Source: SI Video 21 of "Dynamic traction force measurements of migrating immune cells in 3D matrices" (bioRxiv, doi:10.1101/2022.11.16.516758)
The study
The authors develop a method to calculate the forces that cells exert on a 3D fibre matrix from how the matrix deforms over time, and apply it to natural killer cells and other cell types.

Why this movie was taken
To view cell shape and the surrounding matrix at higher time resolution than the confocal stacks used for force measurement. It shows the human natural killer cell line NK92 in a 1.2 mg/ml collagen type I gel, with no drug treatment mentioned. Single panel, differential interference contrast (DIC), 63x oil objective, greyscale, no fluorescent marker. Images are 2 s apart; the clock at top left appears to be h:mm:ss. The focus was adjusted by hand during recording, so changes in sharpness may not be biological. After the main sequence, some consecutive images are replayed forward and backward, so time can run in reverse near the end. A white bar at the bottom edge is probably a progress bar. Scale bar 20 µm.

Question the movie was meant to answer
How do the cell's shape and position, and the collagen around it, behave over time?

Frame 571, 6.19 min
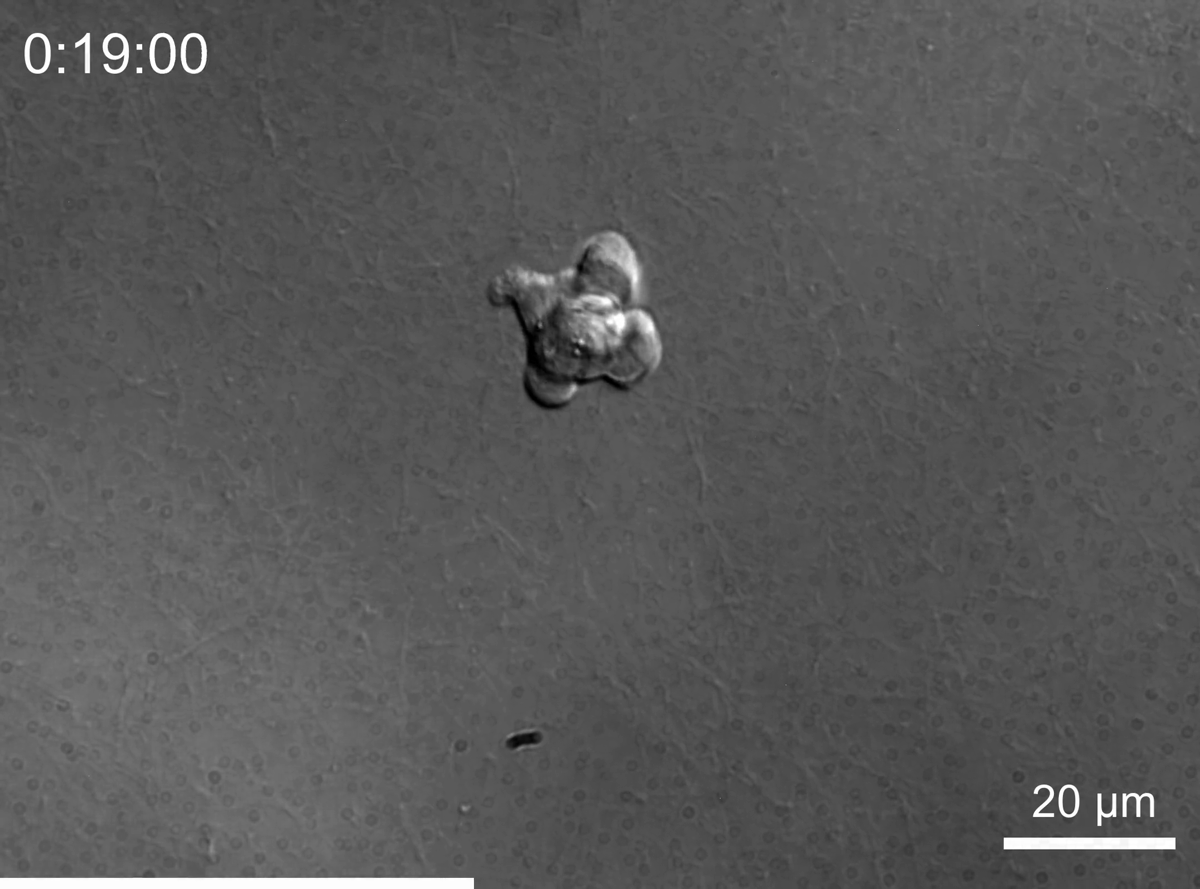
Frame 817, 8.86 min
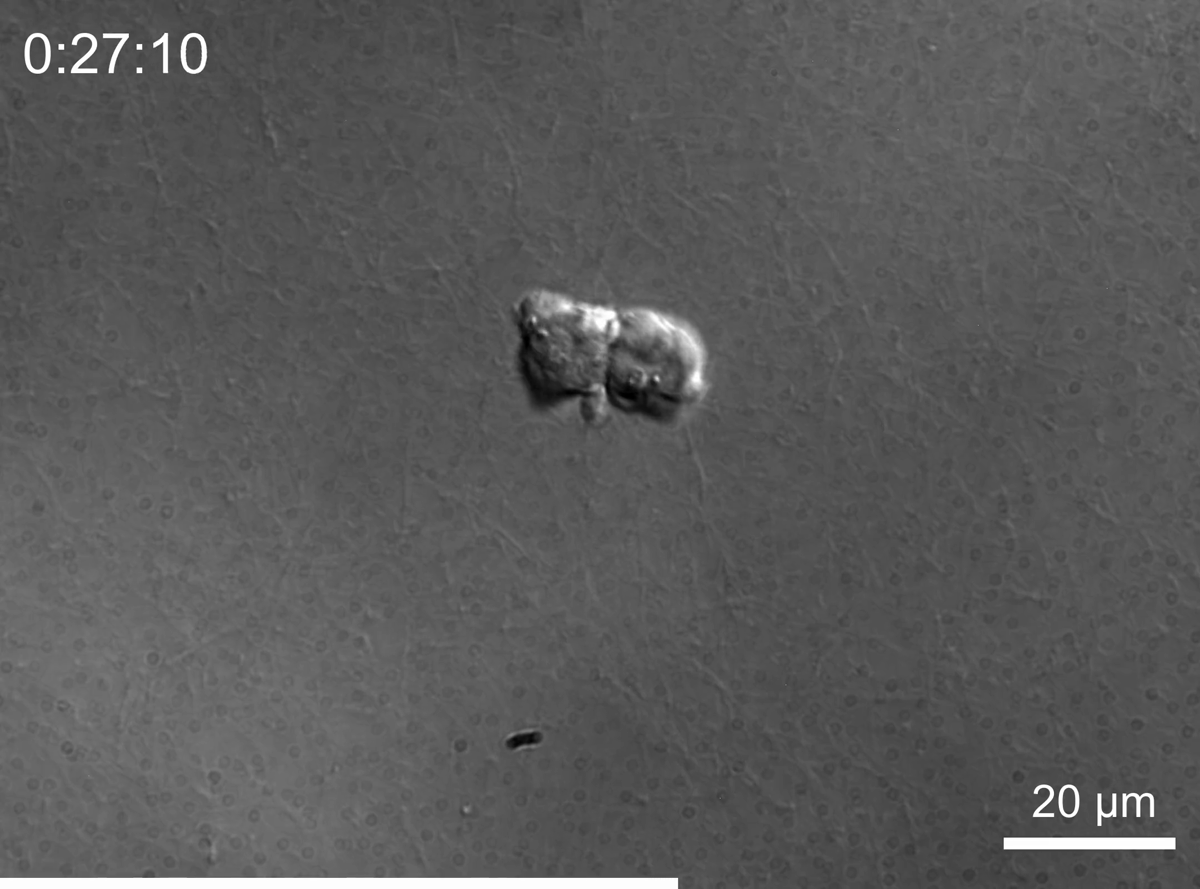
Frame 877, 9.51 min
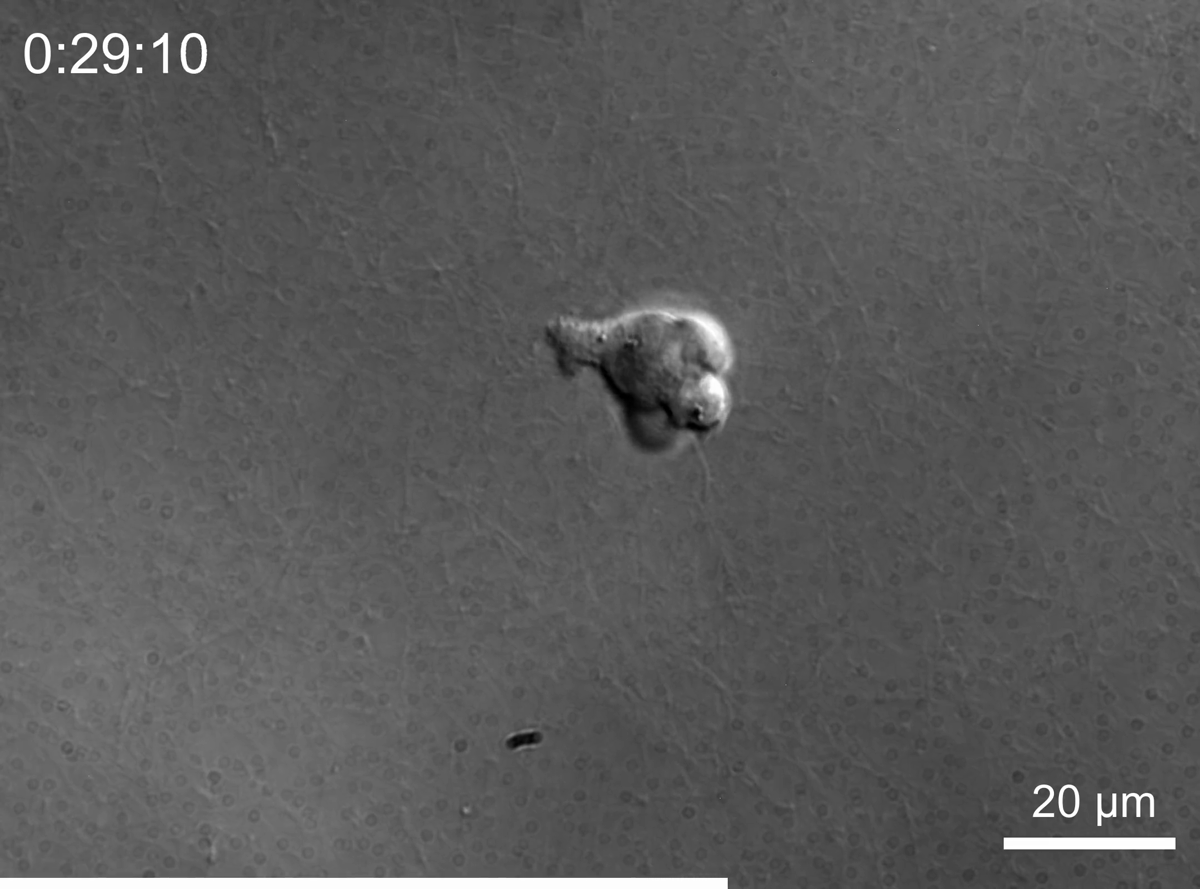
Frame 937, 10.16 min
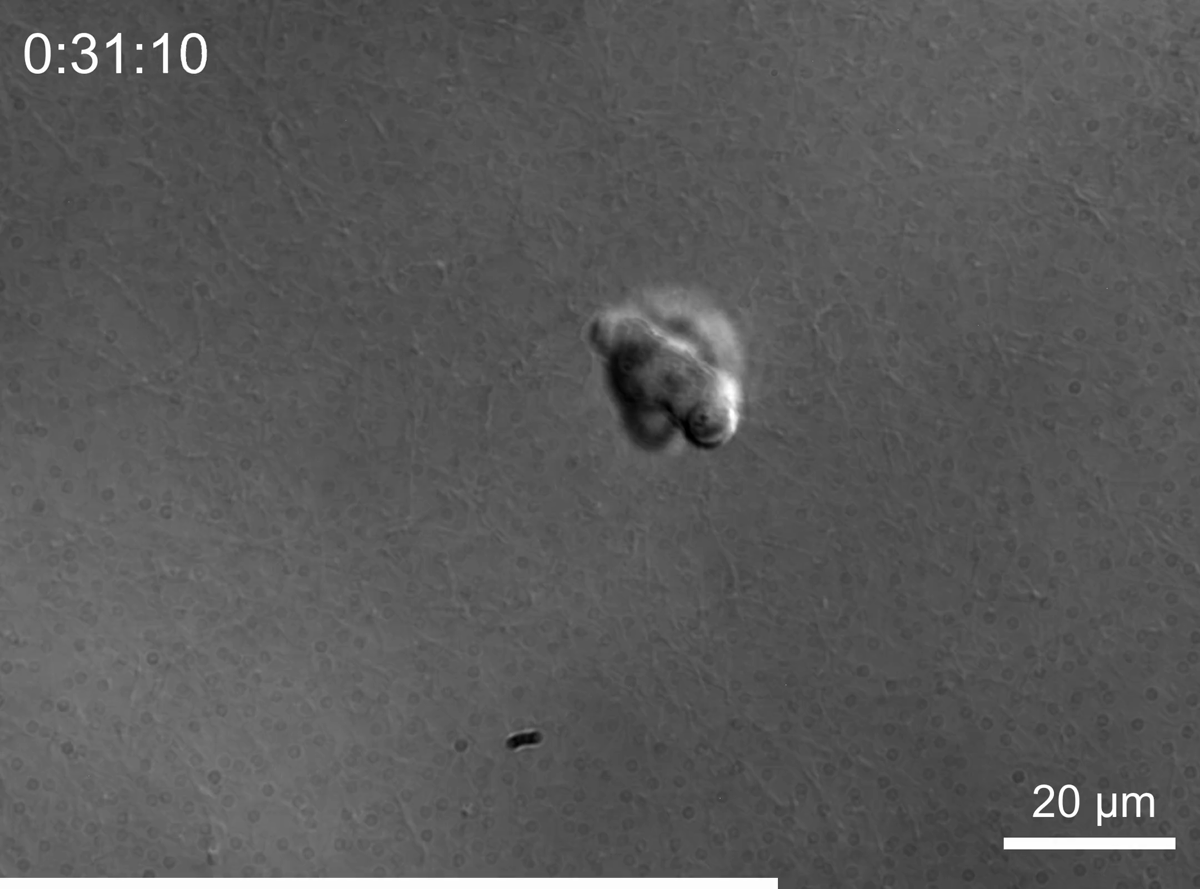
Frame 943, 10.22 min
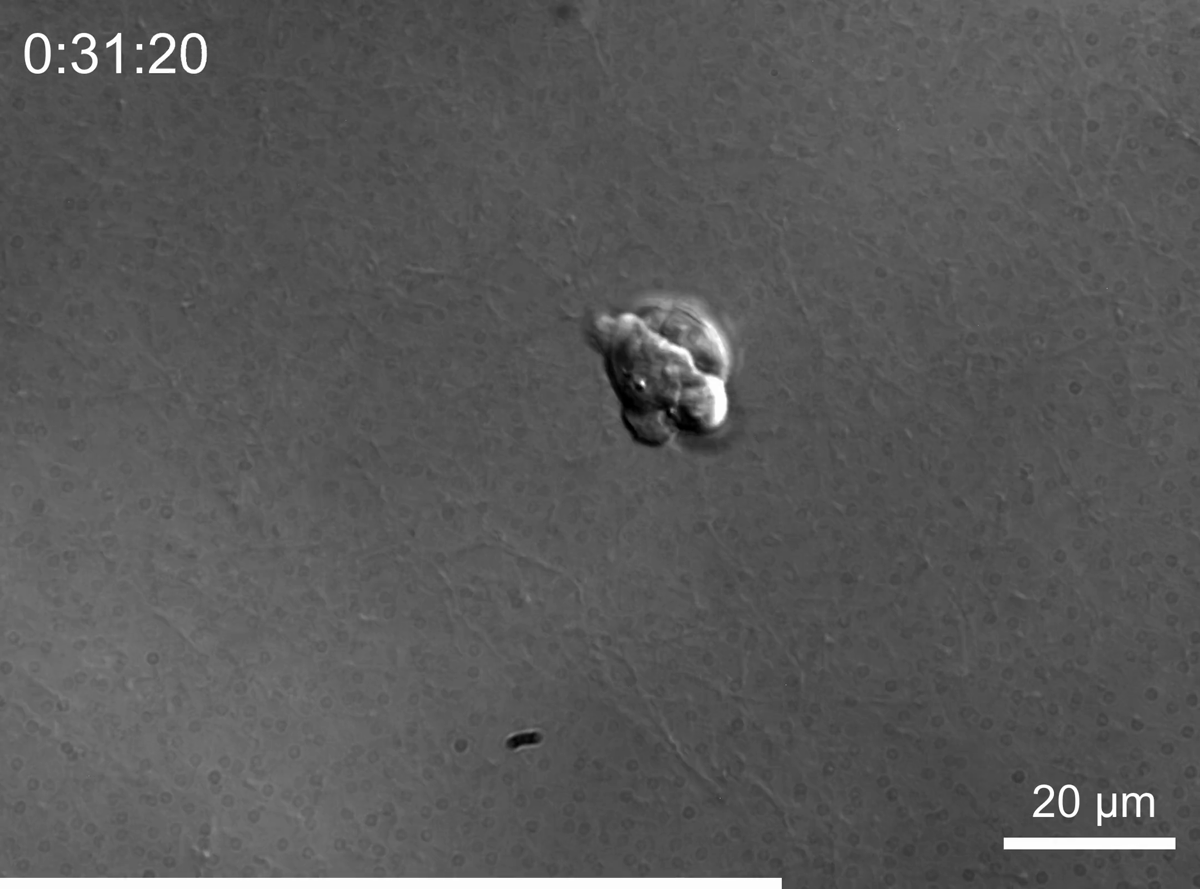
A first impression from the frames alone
Collagen beside the constriction moves inward, and the load then shifts to the front as the body passes. A cell wedging through a gap should push the flanking fibres apart. Here, after the slack phase, fibrils on both sides of the nearly stationary cleft move toward it by 0.2–0.4 µm from about 25:40 to 28:00. One flank then eases, and the pull ahead of the front grows to about 0.5 µm by 29:00 as the rear empties. Fluctuating traction may be expected from the parent study; its place (waist first, front second) is not explained by the background. The cell may grip the pore walls at its waist and use them as a foothold, or fibres hooked in the cleft may be pulled by cortical contraction. Displacements are taken from the earlier notes and were not remeasured on the contact sheets.

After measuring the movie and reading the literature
Collagen pull centres ahead of the waist
In one of two bursts of pulling by a single natural killer cell, collagen beside the cell moved inward before collagen ahead of it, and the opening pull pointed to the cell's front lobe rather than to its waist.

The claim rests on one cell. The order that makes the finding interesting, flanks before front, was seen in one of its two large bursts; in the earlier burst, at 14:00-16:40, both rise together. Tests needed for a mechanism, namely 3D force, adhesion and myosin labels, and more cells at this speed, could not be run.

Natural killer cells move through collagen with long quiet phases and brief strong pulls. The first reader proposed that in one burst the cell grips the gel at its waist and then shifts the load to its front.

The inward motion is real. From about 26:00 collagen above and below the cell moves toward it, reaching regional means of 0.2-0.3 µm by 27:50-28:10, after a quiet period with at most 0.03 µm. Collagen ahead hardly moves until 27:50, then is drawn back 0.29 µm by 29:10, with single vectors near 0.5 µm. Distant fibrils stay nearly still. A focus or stage step at frames 766-771 does not explain it, since the inflow recurs with a later reference and in raw images.

The waist is not where the opening pull points. The displacement lines meet at (690, 429), while the cleft lies near x=600. All 21 variants of the fit, including each flank alone, exclude x=600, though one begins at 606. A synthetic waist pull was recovered at x=600. A new protrusion appears near the convergence point by 27:30.

How tightly the pull is focused is less certain. The flanks fitted separately give two points, each near its own side, so several contacts around the front lobe are possible. Later short-interval fits scatter, and late cumulative fits fall outside the cell. In the earlier burst a front centre beats the cleft by only 3-4°, and half-field fits disagree. The supposed easing of one flank is mostly a change of direction.

The best reading is an ordinary burst pulling near the front lobe. That geometry makes the flanks load first is an inference.

The source paper already draws inward fibre motion around this cell in the earlier burst (Fig. 2f), and shows similar contraction in other NK92 data (SI Figs. 7a and 12). Toxoplasma pulls inward at a fixed constriction, but this cell does not show that. What remains new is a one-event detail of known behaviour.

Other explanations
1. Distributed cortical contraction with several anchors, including the rear: about 23%. For: separate flank centres, upper-left 0.30 µm and rear-side region 0.12 µm inward. Against: the opening fits still lie forward of mid-cell. It overlaps with the best explanation.

2. Grip at the waist used as a foothold (first reader): about 9%. For: both flanks move in while the cleft stays near x=600; upper inflow peaks at x about 580 by 28:00; in the earlier burst a cleft centre fits almost as well. Against: in 26:00-27:30 all 21 fits exclude x=600, and a synthetic waist pull is recovered at x=600.

3. Drift, focus change or dust: under 3%. A real step lies at 766-771, but far fibrils are still and raw images give (686, 438).

4. Wedging that pushes fibres outward: not dominant. Small outward increments appear beside the swelling upper front lobe at 27:10-27:50 (a check map).

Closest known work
Nearest opened: the source preprint 10.1101/2022.11.16.516758 (passages; figures). Same cell line, same movie, inward motion in bursts. Left as new: only the order in one burst and the convergence ahead of the cleft.

PMC9839348 (passages): Toxoplasma in Matrigel pulls matrix inward at a fixed ring where the body constricts. Same as the first reader's idea; differs in organism, and the present pull is not centred on the constriction.

PMC9098560 (passages): bladder cancer cells in collagen, front, rear and lateral displacements that change with time. Same kind of field, different cells and slower sampling.

PMC11338266 (passages): cancer cells in hydrogel channels, front pulling plus rear pushing in confinement.

PMC7480866 (passages): simulated push-pull and rear-squeezing; push-pull is closest to the present reading.

PMC12889812 and PMC6414652: search abstracts only (21, 25).

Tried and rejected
Waist grip. A single traction point (weakened by separate flank fits). Front localisation as a repeated result (weak in the earlier burst). Drift, focus and dust. Mask-based waist position, unreliable and not used. Movie start and late epoch as a third event: no coherent strong inflow, focus changes. Short-interval convergence after 27:10. Not possible here: force reconstruction, out-of-plane motion, adhesion or myosin labels, other cells at 2-s sampling.

